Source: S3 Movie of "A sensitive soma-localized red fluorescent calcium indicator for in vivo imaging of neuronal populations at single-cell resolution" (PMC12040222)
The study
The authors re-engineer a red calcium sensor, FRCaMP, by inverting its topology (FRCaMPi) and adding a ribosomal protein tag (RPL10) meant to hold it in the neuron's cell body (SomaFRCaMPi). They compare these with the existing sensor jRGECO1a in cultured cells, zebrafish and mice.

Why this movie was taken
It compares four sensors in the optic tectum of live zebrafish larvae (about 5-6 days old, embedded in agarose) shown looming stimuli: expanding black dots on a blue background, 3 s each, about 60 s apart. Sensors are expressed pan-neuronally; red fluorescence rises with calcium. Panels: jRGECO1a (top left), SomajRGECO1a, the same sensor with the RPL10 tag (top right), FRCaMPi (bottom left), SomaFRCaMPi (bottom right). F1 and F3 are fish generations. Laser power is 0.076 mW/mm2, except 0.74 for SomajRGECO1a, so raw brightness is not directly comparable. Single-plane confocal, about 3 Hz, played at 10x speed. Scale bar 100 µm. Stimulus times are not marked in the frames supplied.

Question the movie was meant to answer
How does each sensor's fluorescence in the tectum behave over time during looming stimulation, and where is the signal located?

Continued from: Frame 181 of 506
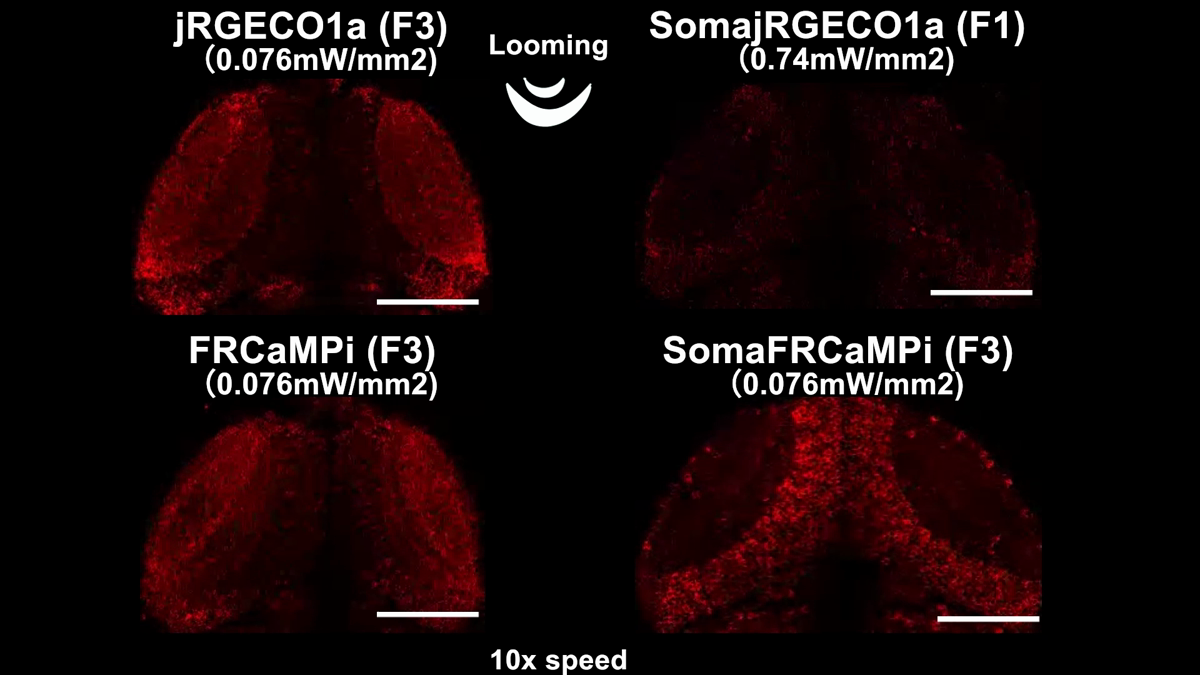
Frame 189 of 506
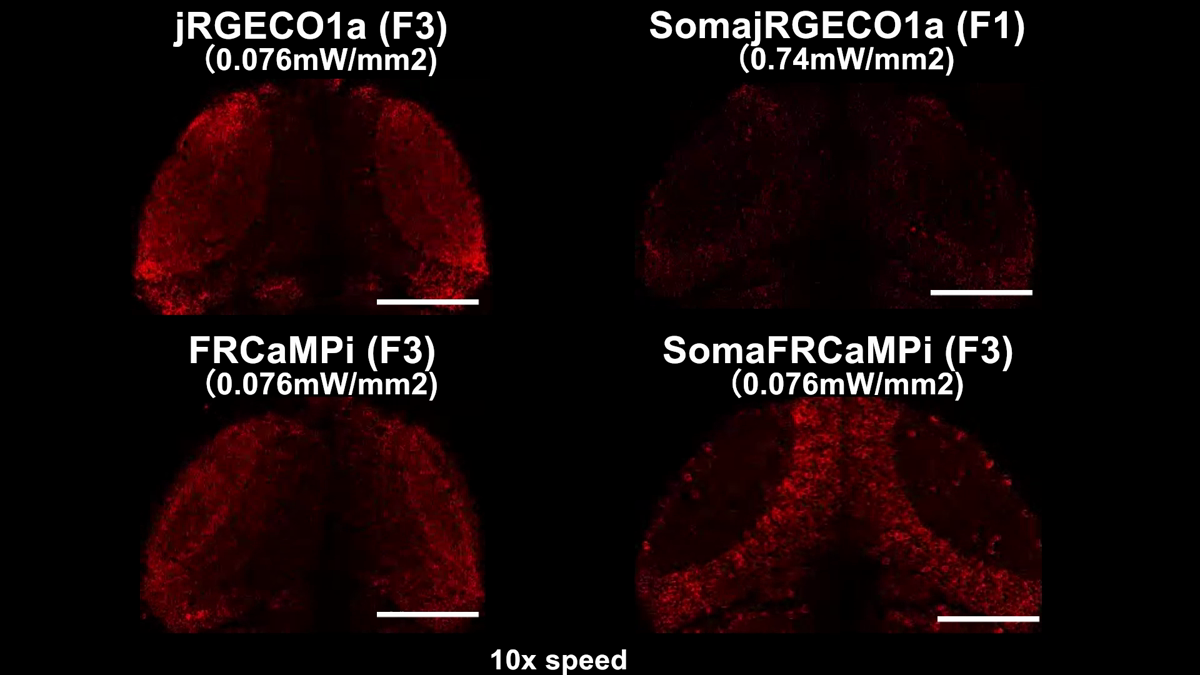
The tectal cell bodies are beginning to clear the calcium they took up during the loom, while part of the jRGECO1a synaptic layer becomes active again. Over about 2.7 s the SomaFRCaMPi periventricular band dims modestly along the midline and arms, much later than the fall in either neuropil signal, and stays well above the dimming neuropil.

In the jRGECO1a fish, the anterior neuropil of one lobe rebrightens by about a third just before the looming marker disappears, while the other lobe changes little. Retinal axons may be responding to the dot vanishing, or to a spontaneous burst; direct brightening of the sensor by returning blue light should affect both lobes. The marker lasts about 6.5 s, twice the stated 3 s loom, so the dot may have finished expanding well before this.

FRCaMPi neuropil fades almost to its earlier level, and its synaptic stripes show again as the brighter response over them clears. SomajRGECO1a somata are close to rest as well, so SomaFRCaMPi somata are the last to recover.

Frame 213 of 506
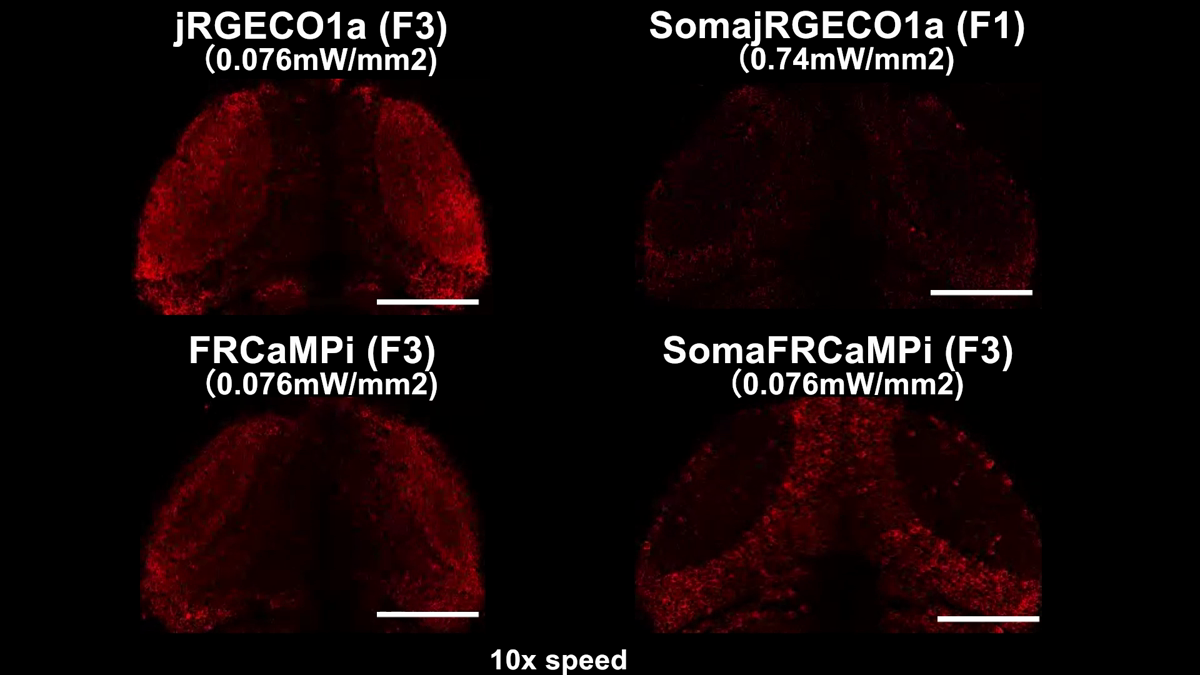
The tectal cell bodies keep clearing calcium after the loom, while the jRGECO1a neuropil produces a fresh burst with no looming marker showing. Over about 8 s, SomaFRCaMPi neurons dim gradually, mostly along the midline where they brightened most at the loom and where the signal passes half-decay within the first 2 s. Many in the posterolateral arms stay bright, and one arm rises slightly again near the end, so a little new firing may ride on the recovery. The outline of the band does not shift, so the decline probably reports calcium leaving the neurons that responded most.

In the jRGECO1a fish, the anterior rebrightening in one lobe fades within roughly 1 to 3 s, so it was a brief transient. Both neuropils then stay dim until the last frame, when their lateral parts brighten together, by over 40% in one lobe and about 20% in the other. The outlines hold, so spontaneous retinal or tectal activity is more likely than movement, but an unmarked visual input cannot be excluded.

FRCaMPi shows no strong transient, and SomajRGECO1a is back at rest.

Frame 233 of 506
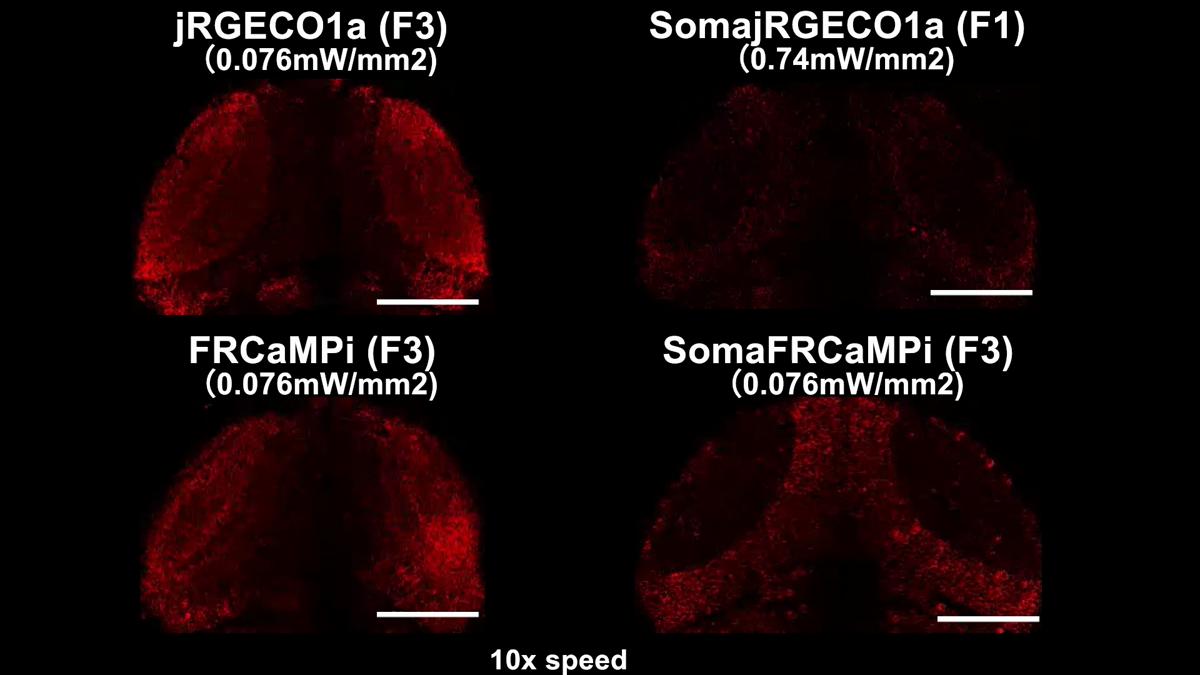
A group of retinal axons and tectal dendrites in one FRCaMPi lobe fires together at the end of this interval. Its posterolateral neuropil brightens by nearly 80% in one frame, after about 6 s without a clear transient and with no looming marker showing. The tissue has not moved, and the site matches the patches that brightened before the loom, so a recurring local group is probably firing spontaneously; in other zebrafish work such assemblies persist without the eyes [PMC6021757]. Its straight front edge may mean the burst began partway through the scan, or reflect compression. Its decay is still to be seen.

SomaFRCaMPi neurons keep dimming slowly along the midline and in the posterolateral arms, apart from a small rebound of the anterior midline cells early on, consistent with somata still clearing calcium. The jRGECO1a lateral burst halves within about 1 s, so it too was brief. A further transient lifts the anterior neuropil of one lobe by nearly a third in the last frame. SomajRGECO1a shows no clear transient.

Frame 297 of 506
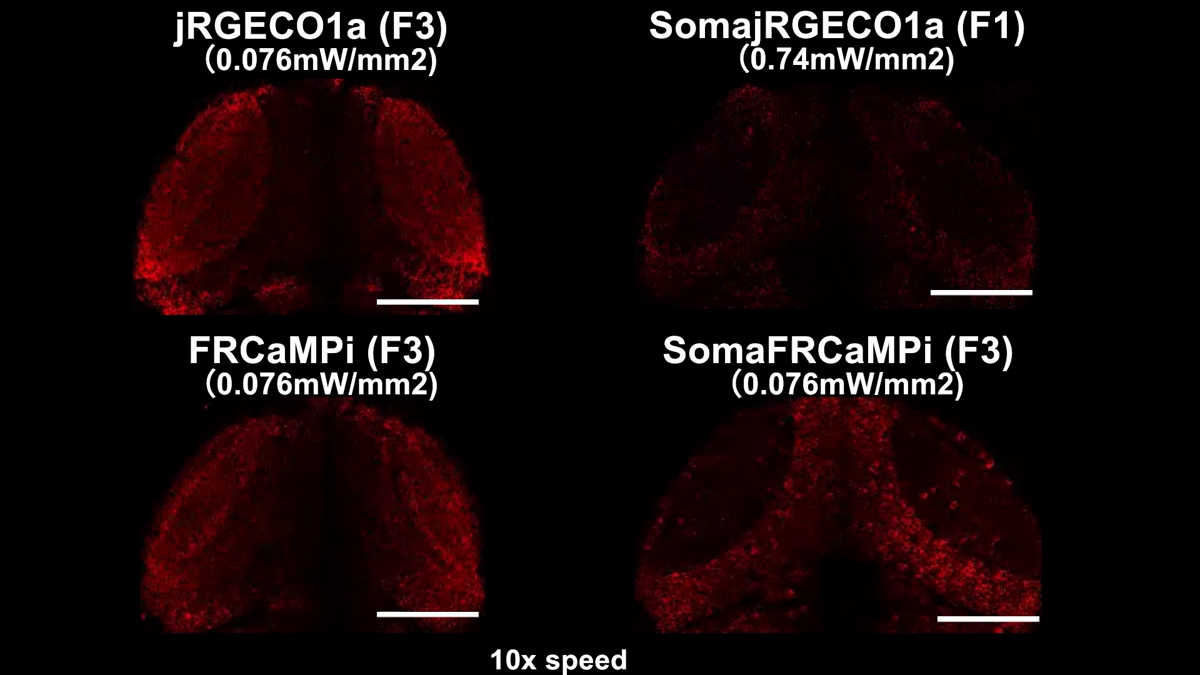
Neurons in one SomaFRCaMPi lobe fire twice between looms. About 4 s in, somata of one posterolateral arm brighten by over a quarter and fade over several seconds; about 19 s in, a larger group in the same arm and along that side of the posterior midline brightens again, with the scattered cells and hazy neuropil of that lobe, which nearly doubles. The other side stays quiet and the outlines hold, so a local ensemble probably fires repeatedly rather than different cells entering focus. The slow recovery from the loom continues elsewhere.

The FRCaMPi burst was brief too. Its posterolateral patch halves in under 3 s and is mostly gone within about 4 s, as calcium leaves the active axons and dendrites. A smaller rise follows at the same region about 17 s in.

In the jRGECO1a fish both lobes flash together posterolaterally about 14 s in, by a quarter, and halve within 1 s. No looming marker is visible, so all three fish are spontaneously active or driven by something unmarked. SomajRGECO1a somata border a dark neuropil without a clear transient.

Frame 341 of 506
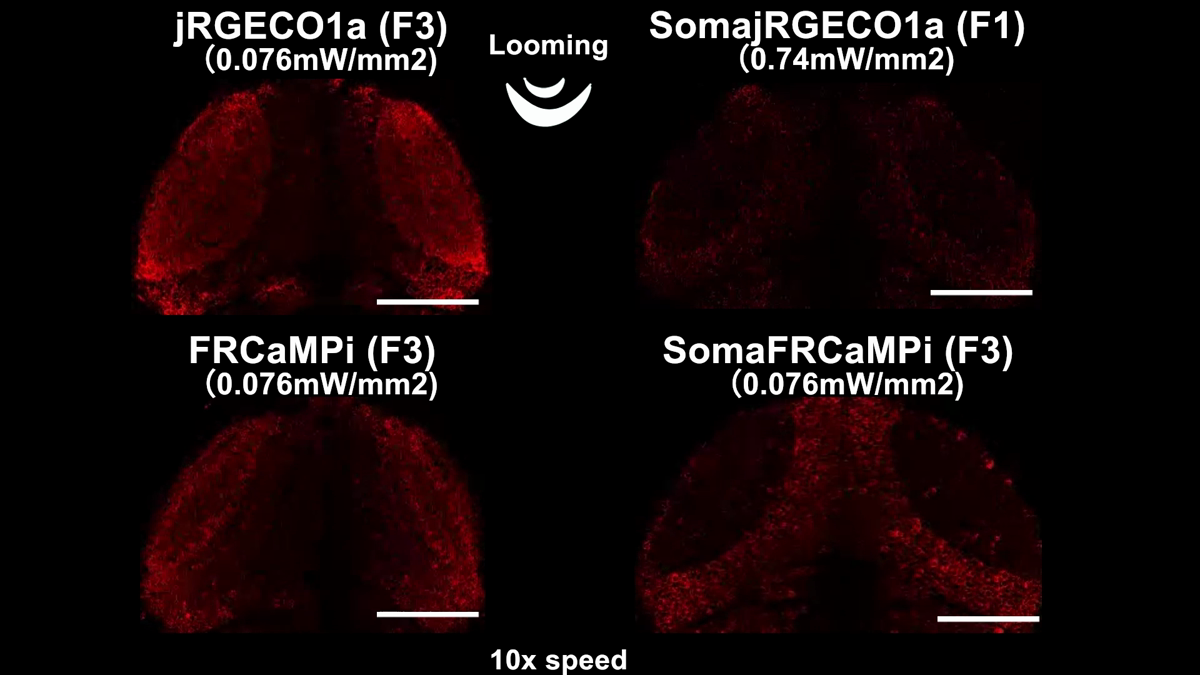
The second looming marker has just appeared, but no fish has yet given its main response. The jRGECO1a fish does show activity: the anterior neuropil of one lobe jumps by about a third two frames before the marker and is already easing as it appears, while the other lobe is unchanged. A spontaneous local burst is therefore more likely than a response to this loom, unless the marker lags the true stimulus. The looms are about 57 s apart, matching the protocol, which supports reading the bursts between them as not loom-driven.

Over the preceding 15 s SomaFRCaMPi neurons in the posterolateral arm that had fired return toward rest, as do the scattered cells and neuropil of that lobe, consistent with calcium being cleared. The midline cells are steady. FRCaMPi neuropil stays near rest after one small transient at its active posterolateral site about 7 s in. SomajRGECO1a is at rest. Every fish therefore enters this loom close to its baseline, except for the one jRGECO1a lobe.

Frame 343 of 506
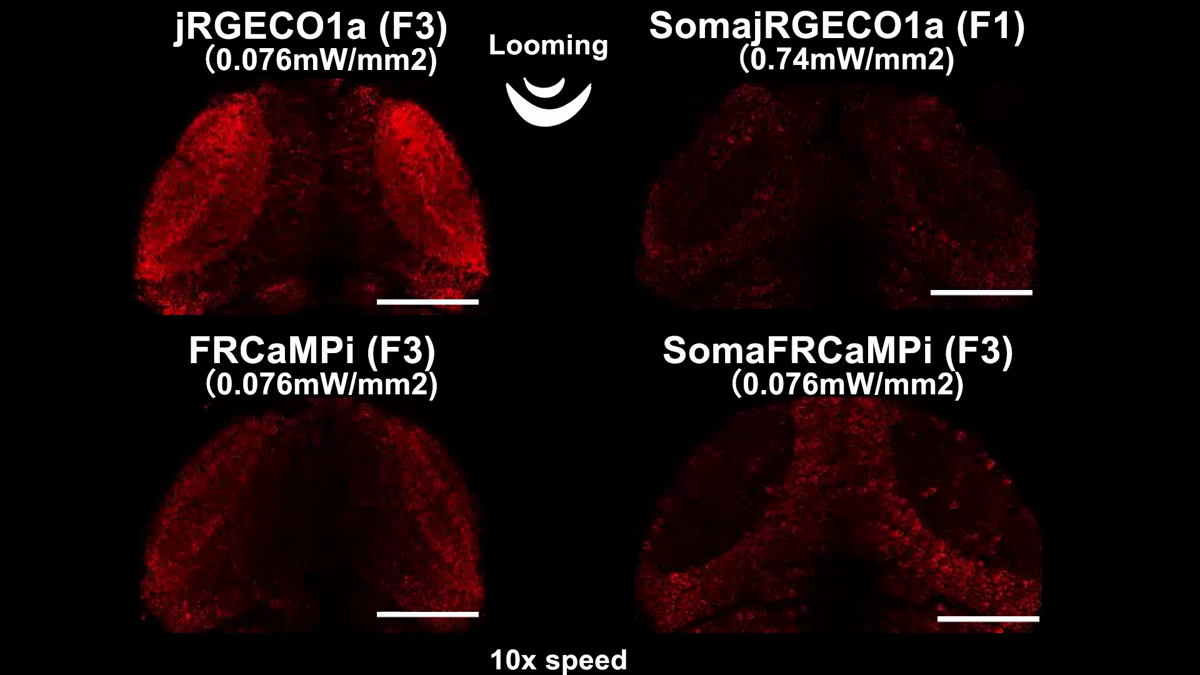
The second loom now drives a strong synaptic response in the jRGECO1a fish. Within one frame (about 0.3 s) calcium floods retinal axons and tectal dendrites, most intensely in the anterior neuropil, which reaches 1.9 to 2.3 times rest; a frame later one lobe eases slightly while the other still climbs, and a posterolateral layer stands out. The map closely repeats the first loom, supporting a visuotopic input. Signal in the periventricular zone between the lobes also rises, by over half, so the untagged sensor probably reports some somata or their neurites too.

SomajRGECO1a responds in the same frame as jRGECO1a: its periventricular cells brighten by a quarter to a third and its dim neuropil by about 60%. This repeats the first loom, so the response is reliable, though not confined to somata.

FRCaMPi neuropil shows no matching rise, though it had brightened by this point at the first loom. In the SomaFRCaMPi fish only one side brightens, at the posterior midline, arm and neuropil, while the other arm is unchanged. This resembles that fish's one-sided bursts between looms. Habituation or a later response is possible in these fish.

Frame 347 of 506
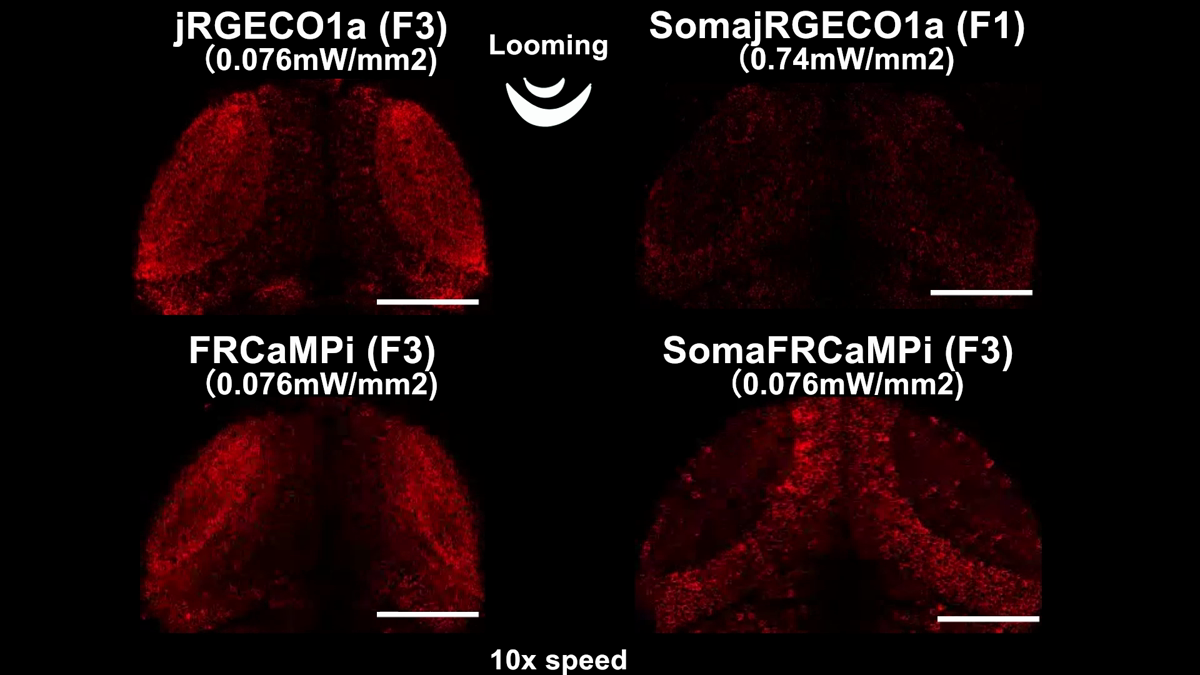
The second loom now drives the tectum in both FRCaMP-based fish, so habituation is no longer needed to explain their silence. In the FRCaMPi fish, calcium rises in retinal axons and tectal dendrites of both lobes in two steps within about 0.6 s, most strongly toward the front, repeating the first loom. In the last frame, SomaFRCaMPi cell bodies brighten sharply, by about half in the anterior midline band and less along both periventricular arms. Tectal neurons are probably firing in response to retinal input. Unlike the preceding one-sided activity, this rise is on both sides, and the outlines stay in place. The neuropil lightens by over half as well, so its silence is only relative.

The jRGECO1a neuropil is already fading, and so is the SomajRGECO1a neuropil, while SomajRGECO1a somata still hold most of their rise. The two jRGECO1a-based fish lead by about 1.3 s here but by only about a frame at the first loom, so imperfect alignment between recordings or differences between fish explain the lead better than sensor speed alone.

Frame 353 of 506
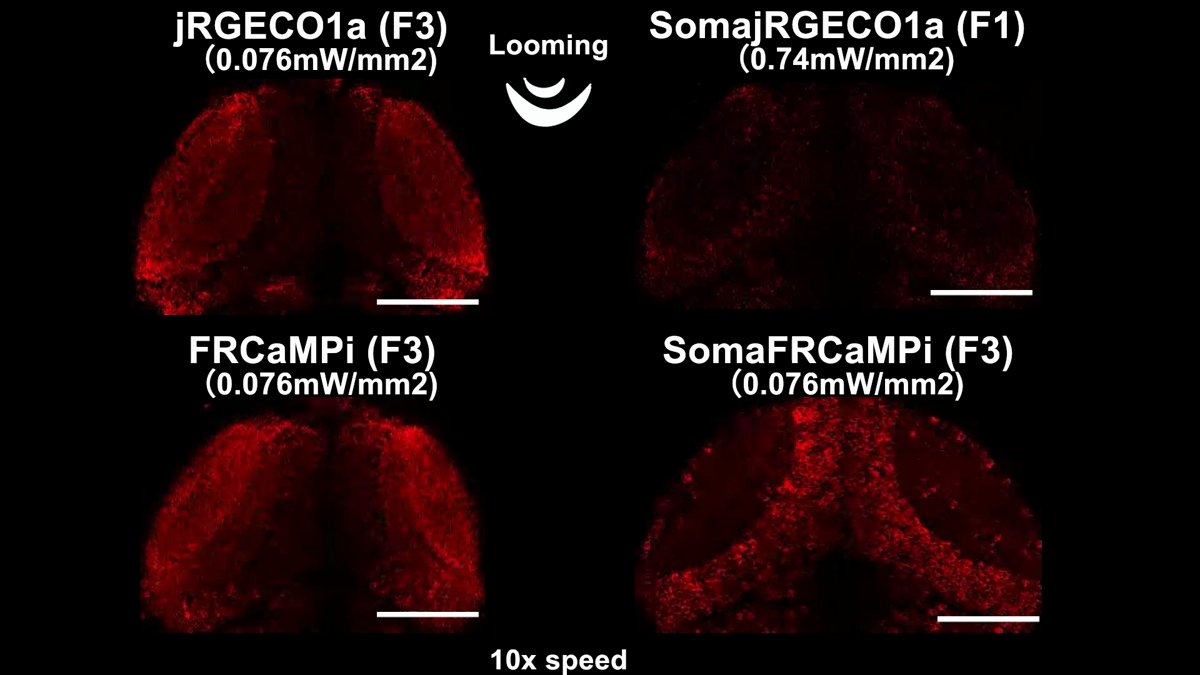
The second loom is separating in time as the first did: the jRGECO1a synaptic signal falls while SomaFRCaMPi cell bodies stay loaded with calcium. Over about 2 s the jRGECO1a neuropil dims in both lobes, fastest at first, and its posterolateral edges stay brightest, so calcium is probably leaving most retinal axons and tectal dendrites as input wanes. Its periventricular signal fades over the same period, as expected of a real response in somata or their neurites. SomaFRCaMPi neurons hold or gain brightness along the midline and in the periventricular arms, well above a neuropil that is itself raised, which supports a sustained somatic response to each loom.

The anterior FRCaMPi neuropil stays bright, and its response spreads to the posterior neuropil. Faint tissue toward the midline also brightens, by over half, probably because periventricular cell bodies or their neurites load with calcium; the brain does not shift, so a movement of new tissue into focus is not needed.

SomajRGECO1a neuropil returns to rest within this period, and its somata dim more slowly, keeping a small rise.

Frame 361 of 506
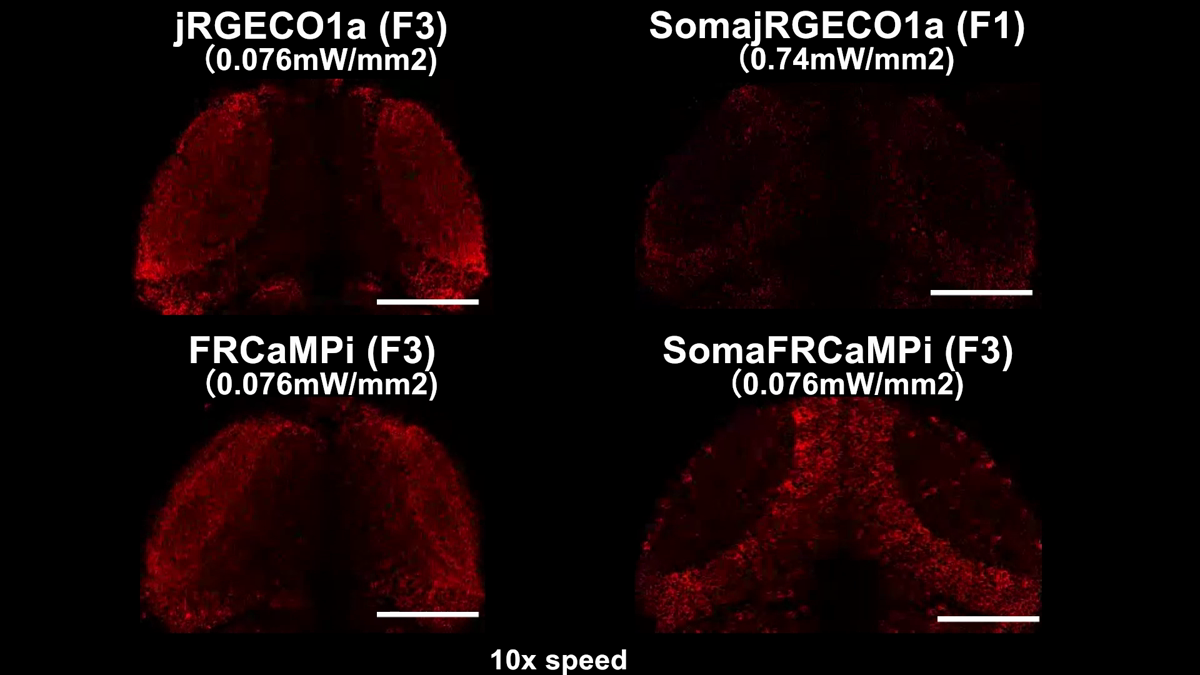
The synaptic response to the second loom is now subsiding in the FRCaMPi fish, while most tectal cell bodies in the SomaFRCaMPi fish still hold calcium. Over about 2.7 s the bright anterior FRCaMPi neuropil fades to well under half of its rise in both lobes, later than the jRGECO1a fall, repeating the order seen after the first loom. The outlines stay in place, so clearance of calcium from retinal axons and tectal dendrites probably explains it.

SomaFRCaMPi neurons dim only slightly along the midline and arms, staying well above the neuropil, which falls faster than the midline somata. Scattered cells there come and go between frames, so I would not read them as firing.

The jRGECO1a neuropil is near its plateau, with persistent posterolateral edges, and does not rebrighten as the marker disappears. The one-lobed rebrightening at the end of the first loom was therefore more likely spontaneous than a reliable response to the dot vanishing. SomajRGECO1a somata are now close to rest, so the long-lasting signal belongs to the SomaFRCaMPi fish.

